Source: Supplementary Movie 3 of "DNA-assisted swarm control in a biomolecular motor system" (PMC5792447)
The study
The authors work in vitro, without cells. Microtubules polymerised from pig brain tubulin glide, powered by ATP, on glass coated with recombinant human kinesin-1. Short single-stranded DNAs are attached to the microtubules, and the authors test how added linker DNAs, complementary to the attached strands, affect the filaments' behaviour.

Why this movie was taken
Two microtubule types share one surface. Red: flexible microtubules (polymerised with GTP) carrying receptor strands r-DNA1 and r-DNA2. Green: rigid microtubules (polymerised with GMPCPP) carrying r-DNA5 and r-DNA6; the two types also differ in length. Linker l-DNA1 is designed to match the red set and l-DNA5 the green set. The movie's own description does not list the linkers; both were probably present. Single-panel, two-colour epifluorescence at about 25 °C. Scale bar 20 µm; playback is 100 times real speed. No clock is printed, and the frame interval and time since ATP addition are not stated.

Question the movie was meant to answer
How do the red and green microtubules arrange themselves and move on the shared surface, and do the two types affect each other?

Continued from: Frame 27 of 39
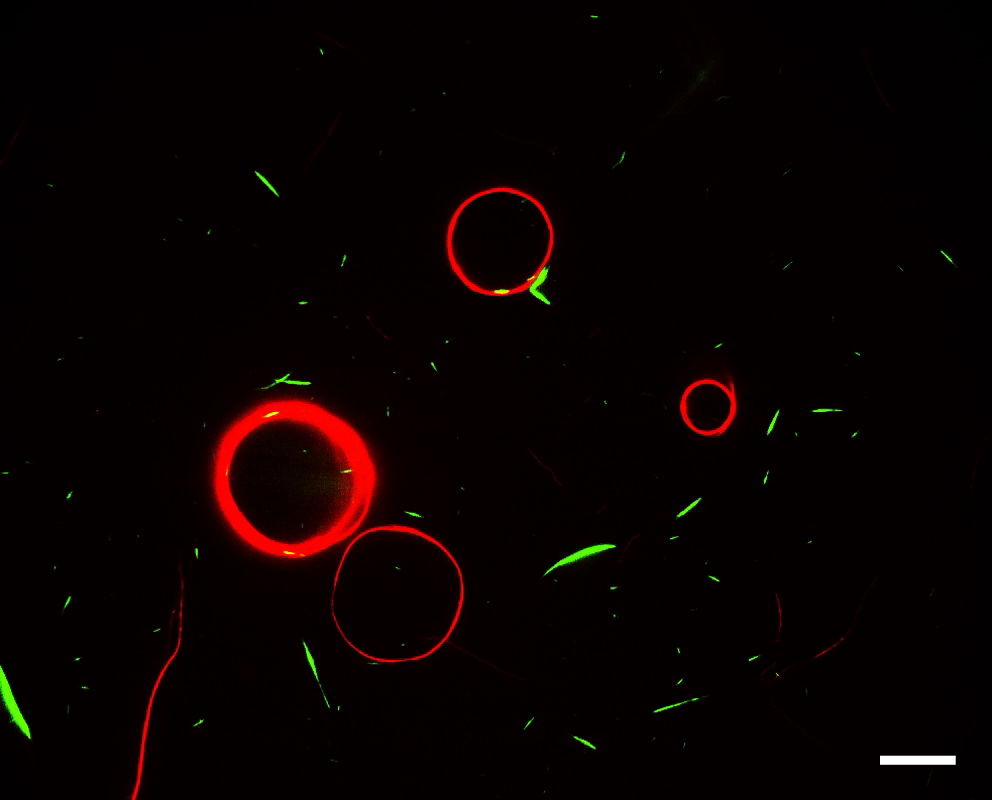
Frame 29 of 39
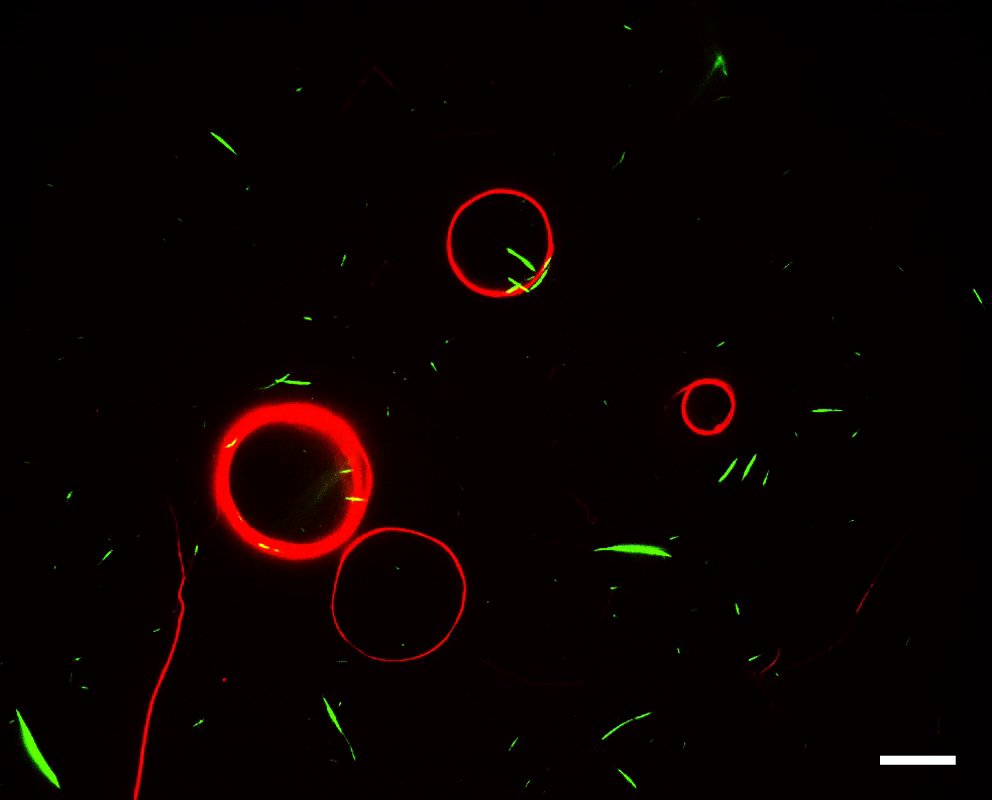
Kinesins pull the V beside the upper ring apart. One rigid bundle, probably the one that had arrived, glides about 12 µm into the ring's interior while others remain bent along the band, so their contact was brief and weak. Beside the thick ring, another rigid bundle glides about 16 µm straight onto the band without turning. Contact with flexible rings therefore need not steer or capture rigid bundles.

The thick ring continues counterclockwise, its loose-layer gap and two rigid fragments travelling 12–13 µm. However, a rigid piece on its lower band creeps about 7 µm the opposite way, probably propelled by motors beneath it. The hazy remnant swings about 45° with the ring and brightens, so its earlier dimming was probably tilt out of focus rather than loss.

The long flexible bundle's tip advances about 14 µm while its bend tightens into a small wave, probably buckling where rear motors push against a slower segment. Thin strands splay near its front, suggesting incomplete cross-linking there, and one of them now reaches the thick ring's outer edge.

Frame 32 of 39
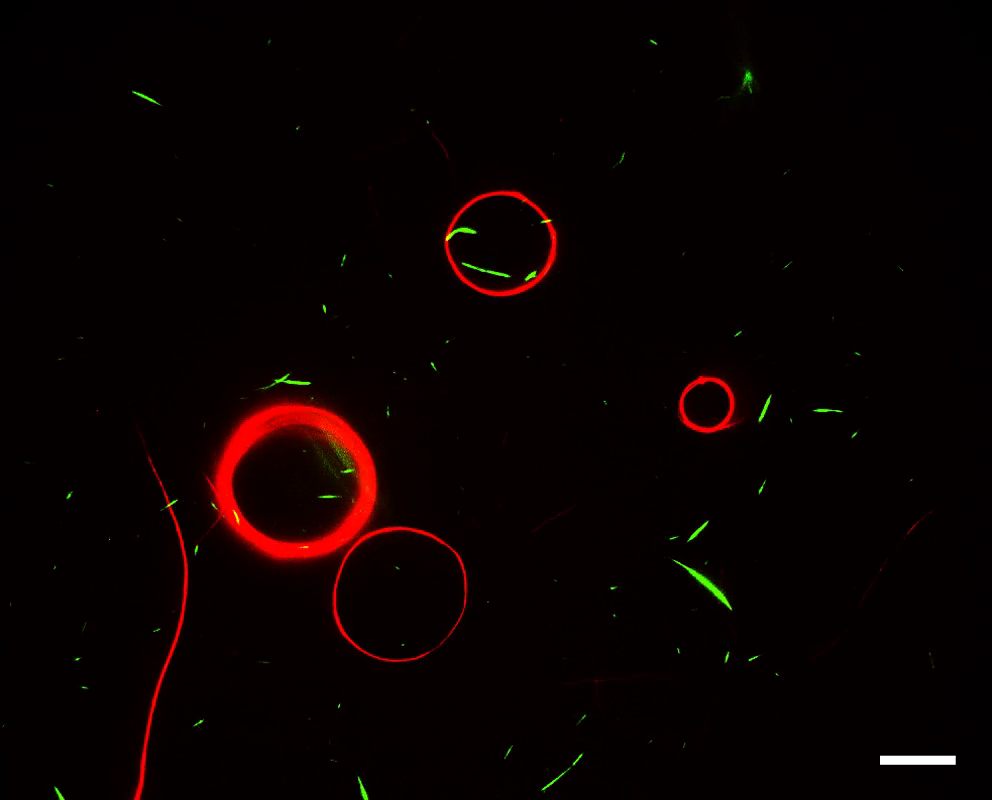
Kinesins keep the rings circulating while bends in open bundles come and go. The long flexible bundle's tip advances about 24 µm and its wave smooths out, so the buckle was transient, probably relaxing once the slower segment freed. The faint strand that splayed from it slides under the thick ring's outer edge, its outside length shrinking; capture and crossing are both possible. The rigid bundle left bent along the upper ring's band straightens as its tail slides out through the bend, so it was probably one continuous bundle following a curved path rather than two joined at a hinge. The other rigid bundle crosses that ring's interior, and its front hooks on reaching the far band.

The smallest ring's knot and loose end turn about 160–180°, or 20 µm along the rim, close to free gliding. A fragment on the thick ring travels similarly counterclockwise, while another on its lower band moves clockwise, favouring self-propulsion. Two neighbouring rigid bundles glide apart in opposite directions, so proximity alone does not join them. The largest compact rigid bundle turns another 36° clockwise without touching a ring. Its heading has swung about 320° since frame 10, bringing it nearly back to where it was: it is running round a loop about 60 µm across, so a lasting bend in the bundle or in its gliding direction probably steers it.

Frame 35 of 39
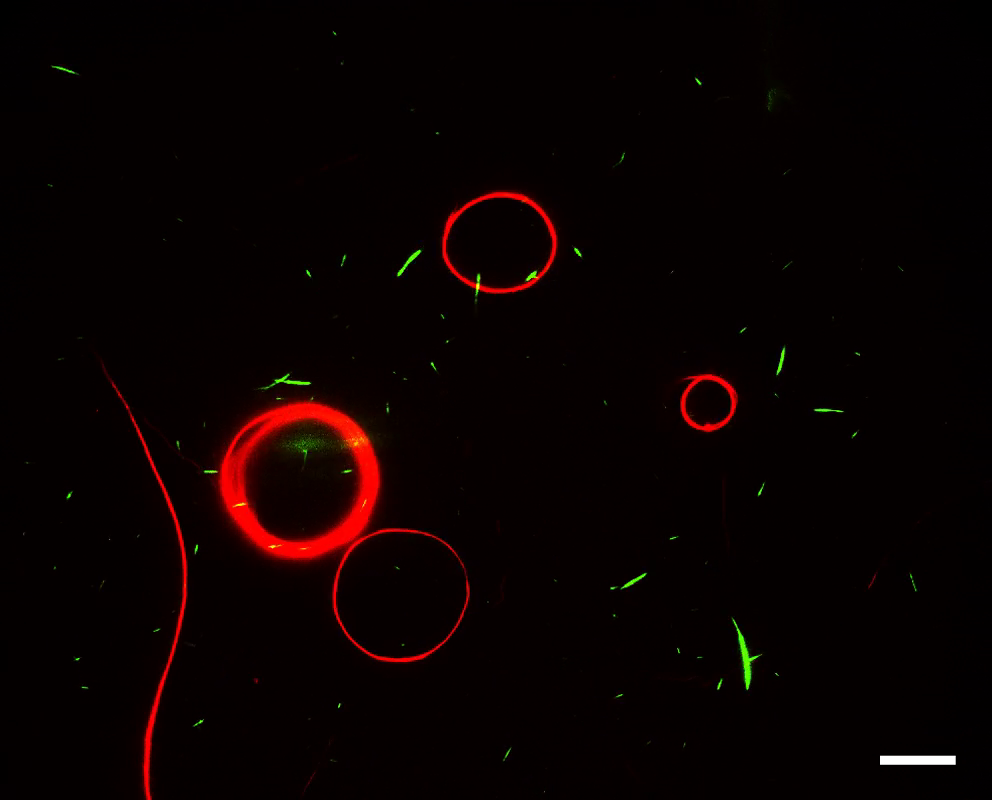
The upper flexible ring probably recruits one of its own kind. Kinesins bring a faint flexible strand tangentially to its left shoulder; the outside tail shortens and disappears, leaving that arc thicker. The strand feeds in counterclockwise, the direction in which the ring circulates, and DNA pairing is a plausible hold. The thick ring shows the opposite outcome: a faint strand emerges from its left edge and glides up and away, against the ring's rotation there. It may be the splayed strand that slid in lower down.

Rigid bundles fare differently at the upper ring. The hooked one straightens and crosses outward at about 5 µm per frame, slower than the 7 µm of free bundles. The other reaches the band, shifts counterclockwise along it and pivots to near-vertical, probably through temporary dragging by the ring plus surface propulsion. The ring becomes oval, its axis ratio rising from about 1.05 to 1.14, so earlier claims of no deformation need softening, although recruitment could also cause this.

A rigid bundle gliding across the thick ring's interior meets its band without turning, while a fragment and the hazy remnant continue counterclockwise. The smallest ring's knot turns about 180°. The largest compact rigid bundle turns another 38° clockwise along its circular path and slides over a stationary rigid piece without carrying it away.

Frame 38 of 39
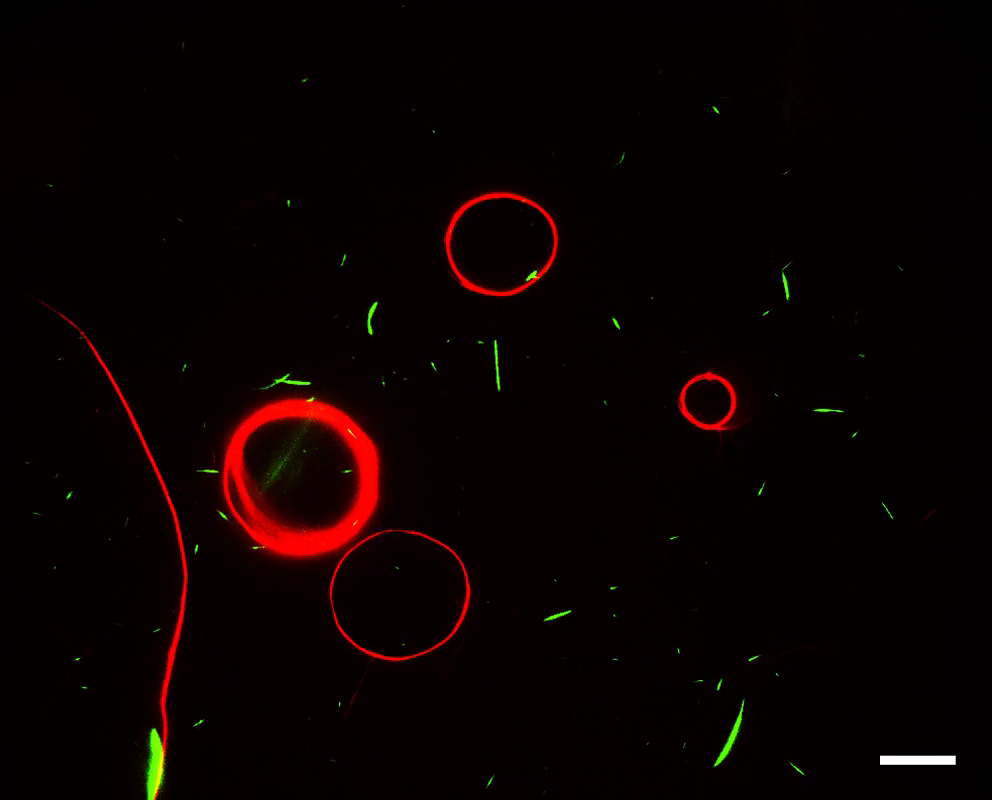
Kinesins keep the upper flexible ring turning counterclockwise, and its newly thickened spot turns with it, from left shoulder to lower left, about 20 µm, supporting retention of the recruited strand. The rigid bundle on its band shifts about 5 µm the same way, then exits and glides straight off, so any drag was brief. As it leaves, the ring starts to round up, its axis ratio falling from about 1.14 to 1.10. That fits release of a pull from the bundle, although a newly joined strand settling into the band could look the same.

On the thick ring, a fragment and the hazy remnant's attached end travel 15–19 µm counterclockwise. Another fragment first turns along the band, then apparently escapes outward, while one on the lower band creeps about 4 µm clockwise. Rigid cargo is therefore held loosely and unevenly. The strand that left the thick ring runs up to the long flexible bundle and is lost alongside it.

A large rigid bundle enters alongside the long flexible bundle, both gliding the same way. A bend in the flexible bundle advances just ahead of it; pushing is possible, but this could be another travelling buckle. A faint flexible strand reaches the smallest ring nearly tangentially, with capture unresolved.

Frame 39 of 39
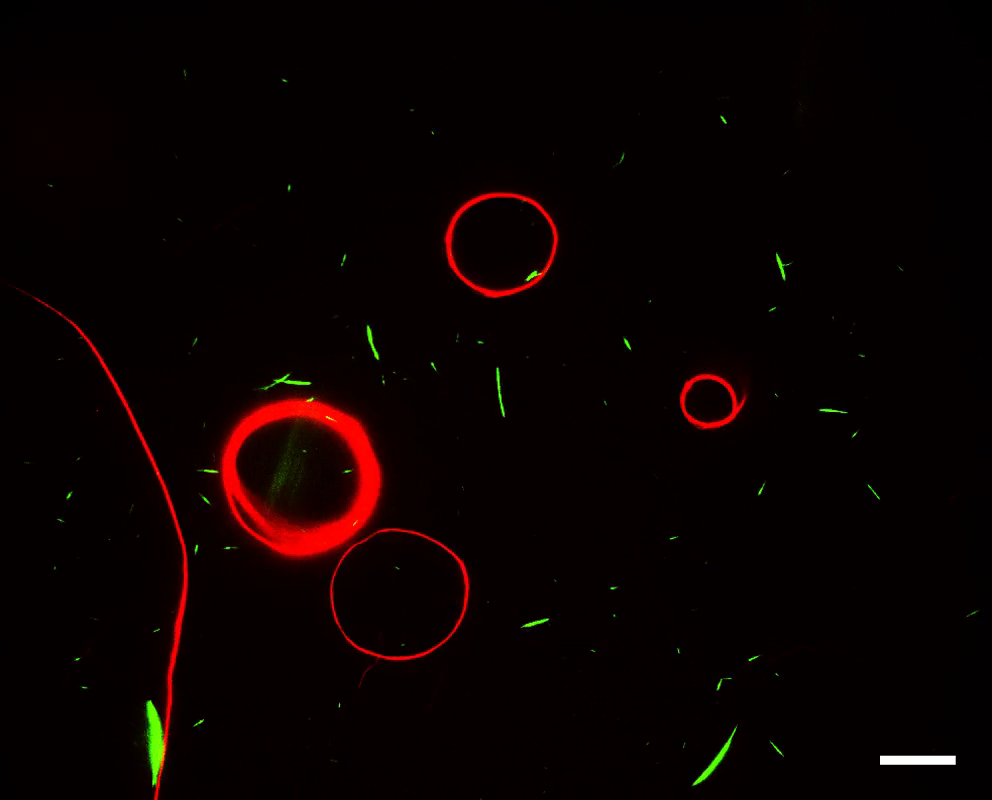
Kinesins propel both microtubule types about 7 µm along their axes in this last interval. The large rigid bundle and the long flexible bundle glide side by side at similar speed, but the flexible bundle's bend ahead of the rigid one smooths out, so sustained pushing looks unlikely and a passing buckle fits better.

The flexible rings keep circulating counterclockwise: the smallest ring's loose end turns by roughly 60°, and the thin loop's thicker arc moves up its right side, as expected if its recruited strand is retained. Another faint strand appears to cross steeply into this loop, again without visible capture. The largest compact rigid bundle ends having turned clockwise through about 400°, slightly more than a full circuit, yet it stays an open bundle and never closes into a ring.

On the thick ring, a fragment and the hazy remnant advance counterclockwise, while the fragment that crept clockwise leaves the lower band and covers about 7 µm, suggesting the ring had held it back. The movie therefore supports sorting of assemblies largely by type, with closed rings against open bundles probably set by stiffness and length, alongside loose, usually temporary cross-type contacts.

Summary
Surface-bound kinesin-1 uses ATP to push microtubules along their axes, while linker DNA probably holds matching filaments side by side so that many motors drive one bundle. Assembly was already advanced at frame 10, with flexible microtubules in four closed rings, about 14 to 40 µm across, plus open strands, and rigid microtubules in mostly straight, tapered bundles. Free rigid bundles glided about 7 µm per frame. At the 0.52–0.54 µm/s measured in a closely related assay (PMC6079095), frames 10–39 would span 6–7 minutes.

All four rings stayed in place and circulated counterclockwise from frame 10 to the end, at 6.5–8 µm per frame along the rim. The large rigid aggregate broke up by frame 19, leaving a hazy remnant that the thick ring carried around. The thin loop, elongated at first, became rounder as the aggregate left it (frames 13–15) and was nearly circular by frame 27. It recruited a flexible strand in frames 23–27, and the upper ring probably did so by frame 35; the smallest ring lost a strand of about 50 µm (frames 15–23). Rigid bundles kept gliding on independent paths, and the largest compact one ran slightly more than once clockwise round a loop about 60 µm across.

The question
Partly answered. The two types sort by kind and differ in form: flexible microtubules mainly circulate as closed rings, and rigid ones travel as open, straighter bundles (frames 10, 23, 39), although a rigid bundle can follow a wide circular path (frames 10–39). They are largely independent, since rigid bundles cross or leave rings with little deformation (frames 13, 29) and a rigid and a flexible bundle glide side by side without sustained pushing (frame 39). They are not wholly isolated: the thick ring carries rigid fragments and the remnant (frames 10–39), and ring shape may respond to rigid contact (frames 13–15 and 32–38).

This movie alone cannot prove that DNA pairing causes the sorting, because initial assembly and a no-linker control are not shown. The paper's single-type movies help: each type glides as single filaments before linker is added, bundles with it, and comes apart after dissociation DNA. Stiffness and length differ together here. In related work, shortening flexible microtubules switched them from circular to translational motion (PMC6079095), so length matters too.

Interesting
1. All four rings turn counterclockwise, as does the flexible ring in the paper's Supplementary Movie 2, while the largest compact rigid bundle circles clockwise. This could reflect a handed twist that differs between the two lattices or a shared history, but five rings could agree by chance (1 in 16 for either direction) and one bundle says little. Low confidence. Test: score many rings and curving bundles, with microtubules of controlled protofilament number.

2. Approach angle and direction may decide capture. Two strands arriving tangentially and heading the ring's way appeared to join (frames 23–27, 35), steep ones mostly crossed, and strands heading against the rotation left the smallest and thick rings (frames 15–23, 33–35). In related work, filaments joined when moving the same way and passed when opposed (PMC6079095). Moderate confidence, few events. Test: measure capture against angle and direction while varying linker concentration.

3. Rim speed is similar in thick and small rings and close to free gliding (6.7, 6.9 and 7.0 µm per frame). Added filaments may bring enough motors to offset their load, or load may be negligible, although filaments above the motors' reach would be carried passively. Fairly confident about the speed, unsure of the cause. Test: vary kinesin density and ATP, and measure speed against ring thickness.

